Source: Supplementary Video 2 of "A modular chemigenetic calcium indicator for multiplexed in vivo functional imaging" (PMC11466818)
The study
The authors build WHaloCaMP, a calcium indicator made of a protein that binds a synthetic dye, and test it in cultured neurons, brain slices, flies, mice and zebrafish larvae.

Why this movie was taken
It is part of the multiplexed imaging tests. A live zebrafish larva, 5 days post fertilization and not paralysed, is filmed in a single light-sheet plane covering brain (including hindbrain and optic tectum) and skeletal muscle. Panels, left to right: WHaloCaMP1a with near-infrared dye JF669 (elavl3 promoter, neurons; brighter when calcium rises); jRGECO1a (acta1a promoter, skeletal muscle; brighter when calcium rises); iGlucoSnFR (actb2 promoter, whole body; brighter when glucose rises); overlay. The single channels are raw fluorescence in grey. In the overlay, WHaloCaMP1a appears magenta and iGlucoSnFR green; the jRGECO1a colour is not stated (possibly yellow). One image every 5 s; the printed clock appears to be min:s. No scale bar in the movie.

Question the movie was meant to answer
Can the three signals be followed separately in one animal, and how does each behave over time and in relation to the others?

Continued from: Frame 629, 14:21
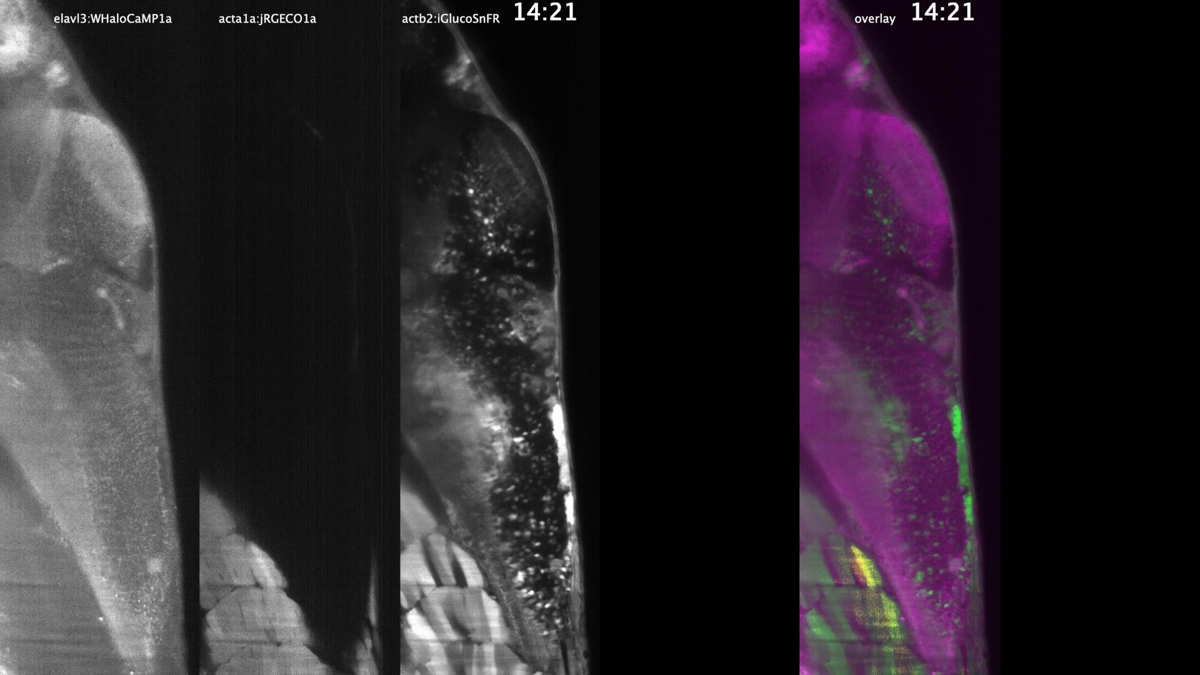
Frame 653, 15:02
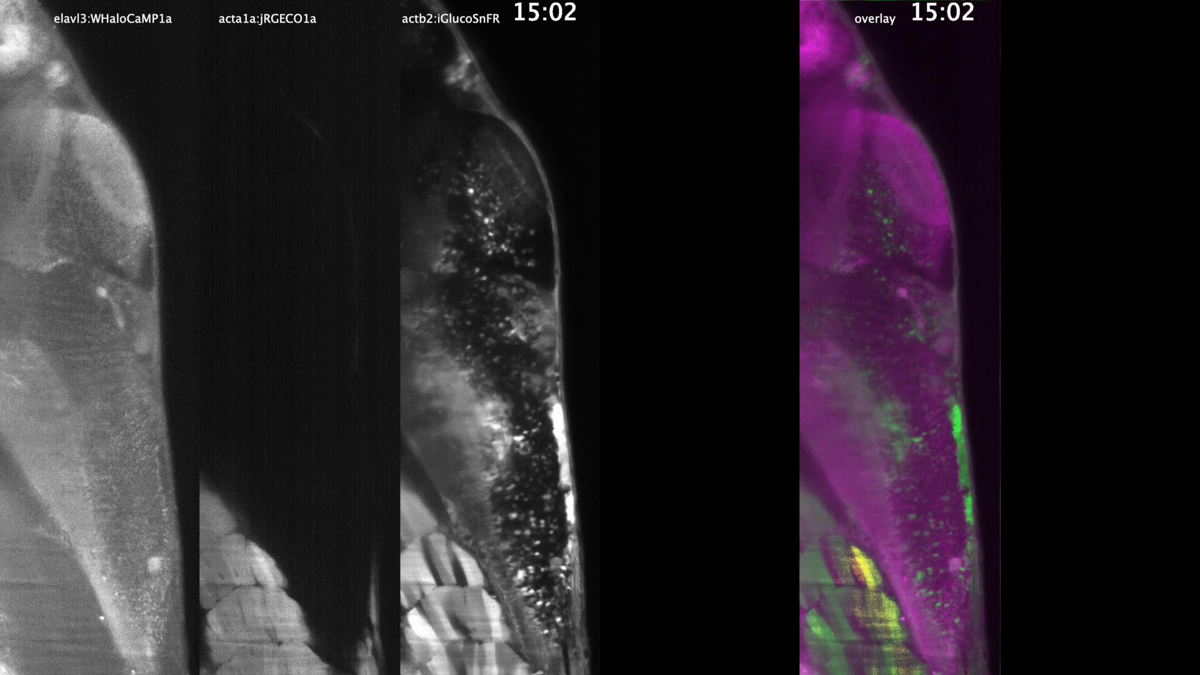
The larva makes another strong motor effort, its twelfth, about 158 s after the last one. At 14:47 jRGECO1a is up about 65% in every visible muscle segment and in the dorsal strip, in sharp tissue. At 14:52 it is still about 62% up, and at 14:57 about 21%, while the hindbrain moves. Earlier efforts had lost most of their signal within 5 to 10 s, so excitation was repeated or prolonged. By 15:02 muscle is within 3% of baseline, consistent with reuptake into the sarcoplasmic reticulum.

Hindbrain neurons rise broadly, but later in the images than muscle. WHaloCaMP1a is flat at 14:47, about 5% up at 14:52 in largely sharp tissue and about 8 to 11% up at 14:57. Muscle cannot act before its motor neurons, so the flat first image probably means that the brain was imaged before the effort began and the muscle after. At 15:02 the compact dorsal patch in the caudal hindbrain and the spot behind the tectum are each about 10% up, for the third time, after the broad hindbrain rise. That order suggests feedback or prolonged firing; iGlucoSnFR at both sites does not rise.

Muscle iGlucoSnFR is about 2% higher by 15:02, a possible small glucose rise or a shifted fibre pattern.

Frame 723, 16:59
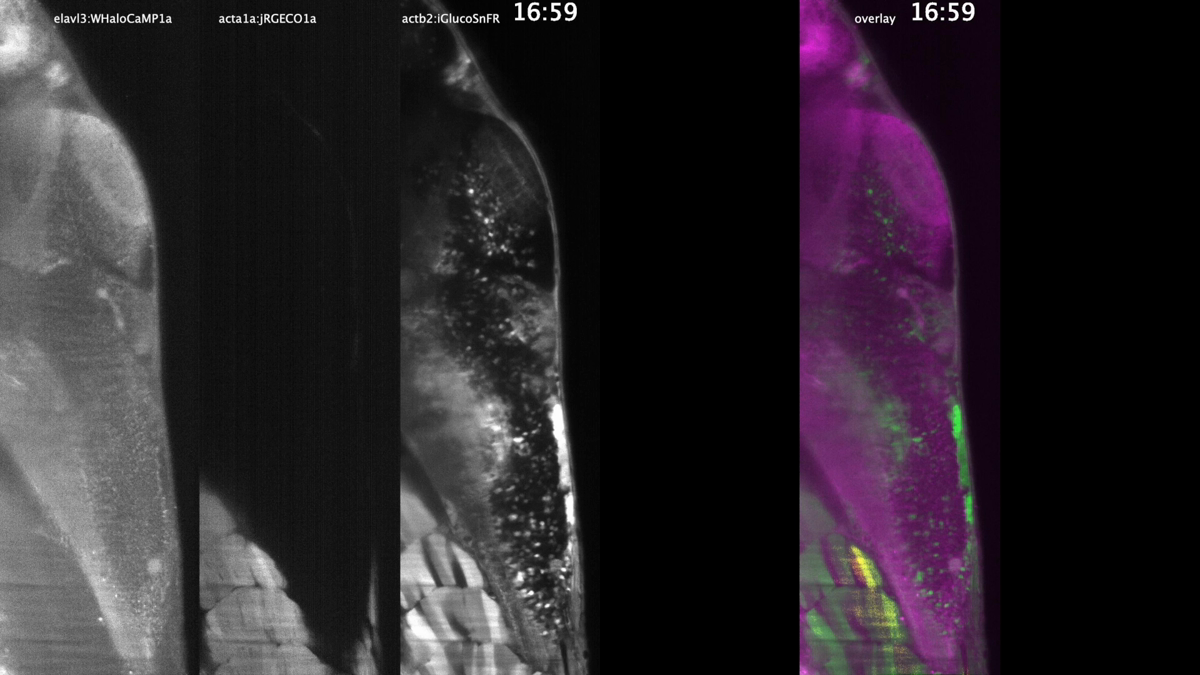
The larva rests for these two minutes while its neurons' local response to the last effort fades for a third time. WHaloCaMP1a in the compact dorsal patch of the caudal hindbrain falls from about 11 to 13% up at 15:02 to about 4% at 15:07, and is close to its earlier level by about 15:12 to 15:23. The spot behind the tectum follows the same course. Two separate sites fading together within 10 to 20 s could share an input, such as movement feedback or an arousal signal, but elavl3 cannot identify the cells.

The large muscle segments lose their small jRGECO1a residue and show no shared rise. At 16:34 a short stretch of the dorsal strip brightens alone by up to about 30% for a single image, with the tissue in place, which is probably calcium release in a few fibres rather than a whole effort. The tectal neuropil also shows weak local events, at 15:43, 16:03, 16:19 and 16:39, with the large muscle segments at rest.

Muscle iGlucoSnFR, about 2% higher after the effort, declines by about 1% over the next minute. With the fibre pattern slightly shifted, this is compatible with a small, slow glucose transient but does not establish one.

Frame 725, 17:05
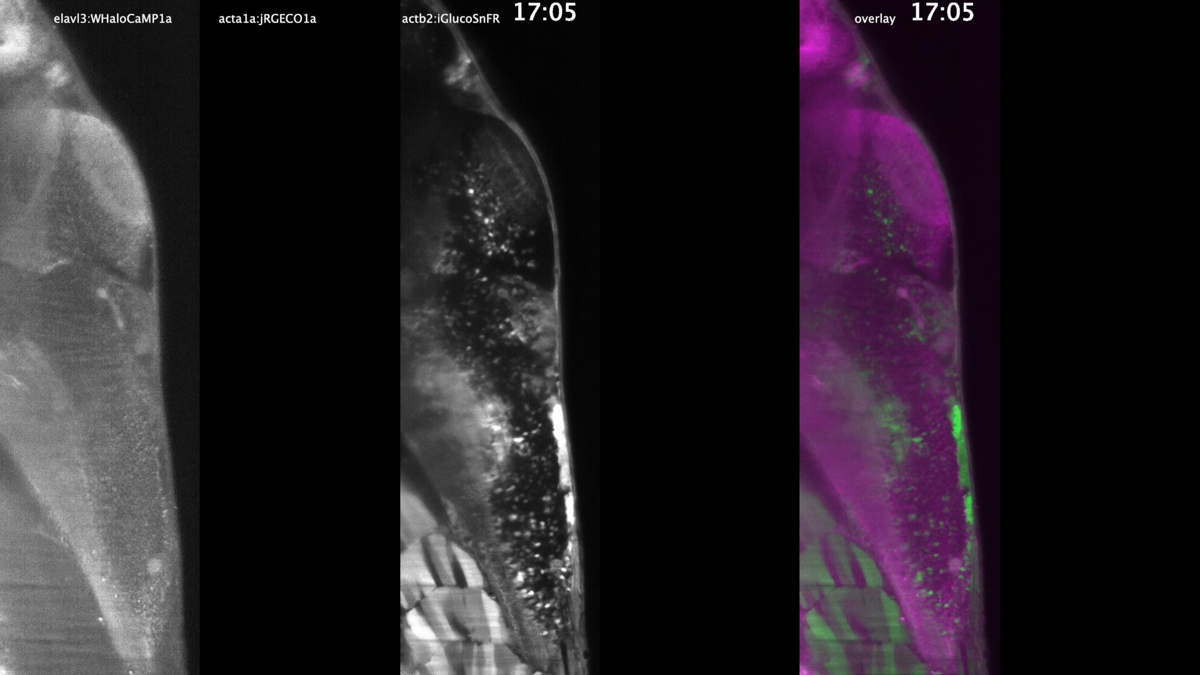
The larva shows no sign of a new motor effort over these 5 s, but its muscle calcium cannot be read at 17:05. The jRGECO1a signal is lost from every fibre at once, together with the faint background outside the fish, which points to a missing image in that channel. Real calcium clearance would leave the resting glow that these fibres have kept after every effort. Muscle fibres remain visible through iGlucoSnFR, with their pattern and septa in register with the hindbrain, so the tissue is intact and not visibly displaced. A contraction that left no lasting shift could still go unseen.

Neurons show no clear WHaloCaMP1a change: the broad hindbrain signal that has accompanied every shared muscle rise is absent, which makes a new effort less likely, and the compact patch in the dorsal caudal hindbrain and the spot behind the tectum stay at the level they had settled to. iGlucoSnFR also holds in muscle, brain and skin, with no evident change in glucose over this step.

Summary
Brain and spinal neurons command trunk muscle through motor neurons, and calcium released from the sarcoplasmic reticulum drives contraction; glucose helps fuel both tissues. This larva alternated quiet with twelve motor efforts, at about 01:31, 02:43, 04:04, 04:45, 05:31, 06:12, 08:04, 08:55, 09:56, 10:47, 12:09 and 14:47. In each, jRGECO1a rose 15 to 80% across the visible muscle segments and mostly fell within 5 to 15 s, consistent with calcium reuptake. Only a few fibres were active at 01:26, 12:04 and 16:34. Intervals of about 41 to 158 s fit irregular, probably spontaneous commands.

Neurons showed two kinds of activity. With every effort, WHaloCaMP1a rose about 5 to 13% in the caudal hindbrain, less in the neuropil ahead, and faded within about 10 s. Independently, small spots in the tectal neuropil flashed for 5 to 10 s, often with muscle at rest. After the 08:55, 12:09 and 14:47 efforts, a compact dorsal hindbrain patch and a spot behind the tectum also brightened and faded over 10 to 20 s. iGlucoSnFR kept its uneven pattern but crept upward. The missing jRGECO1a signal at 17:05 is an acquisition gap.

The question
Largely yes for separation. At 04:04 and 10:47 the hindbrain signal shows that the effort was already under way when the brain was imaged; jRGECO1a is up 35 to 47%, while iGlucoSnFR in muscle changes by 1% or less and the faint WHaloCaMP1a-channel haze over muscle by about 1%. Tectal flashes appear in WHaloCaMP1a with no iGlucoSnFR change. Crosstalk is therefore small, though not measured exactly.

Over time, muscle and hindbrain calcium rise together in all twelve efforts, including sharp, nearly unmoved images. Which leads cannot be read: muscle moved in images where the brain had not, so the channels were probably exposed at different moments within each 5 s. A glucose relationship is not shown. Muscle iGlucoSnFR changed by only about 0 to 2% around efforts, which shifted fibres could explain.

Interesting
First, the dorsal hindbrain patch and the spot behind the tectum respond to three efforts but hardly to the others, although the broad hindbrain rise occurs every time. They may carry movement feedback or an arousal signal. Confidence is fairly high that calcium changes, since iGlucoSnFR there does not rise, and low about its role. Faster volumetric imaging, compared in paralysed fish with motor nerve recordings, would test it.

Second, recruitment varies: at 12:04 a few fibre columns light up 5 s before all segments do, and the dorsal strip twice acts without the large segments. This may show a graded motor drive. Confidence is high for the selective activation, low for its cause. High-speed imaging with tail tracking and motor neuron recording would decide, and would also separate alternating swimming from co-contraction, which this near-sagittal plane cannot.

Third, iGlucoSnFR rises about 5 to 7% over 17 minutes in muscle, brain and skin alike, while resting jRGECO1a is steady and WHaloCaMP1a falls about 2%. A whole-body glucose rise is possible, but so is a slow change in the reporter under light. Confidence is high for the drift, low for glucose. A glucose-insensitive control would test it.

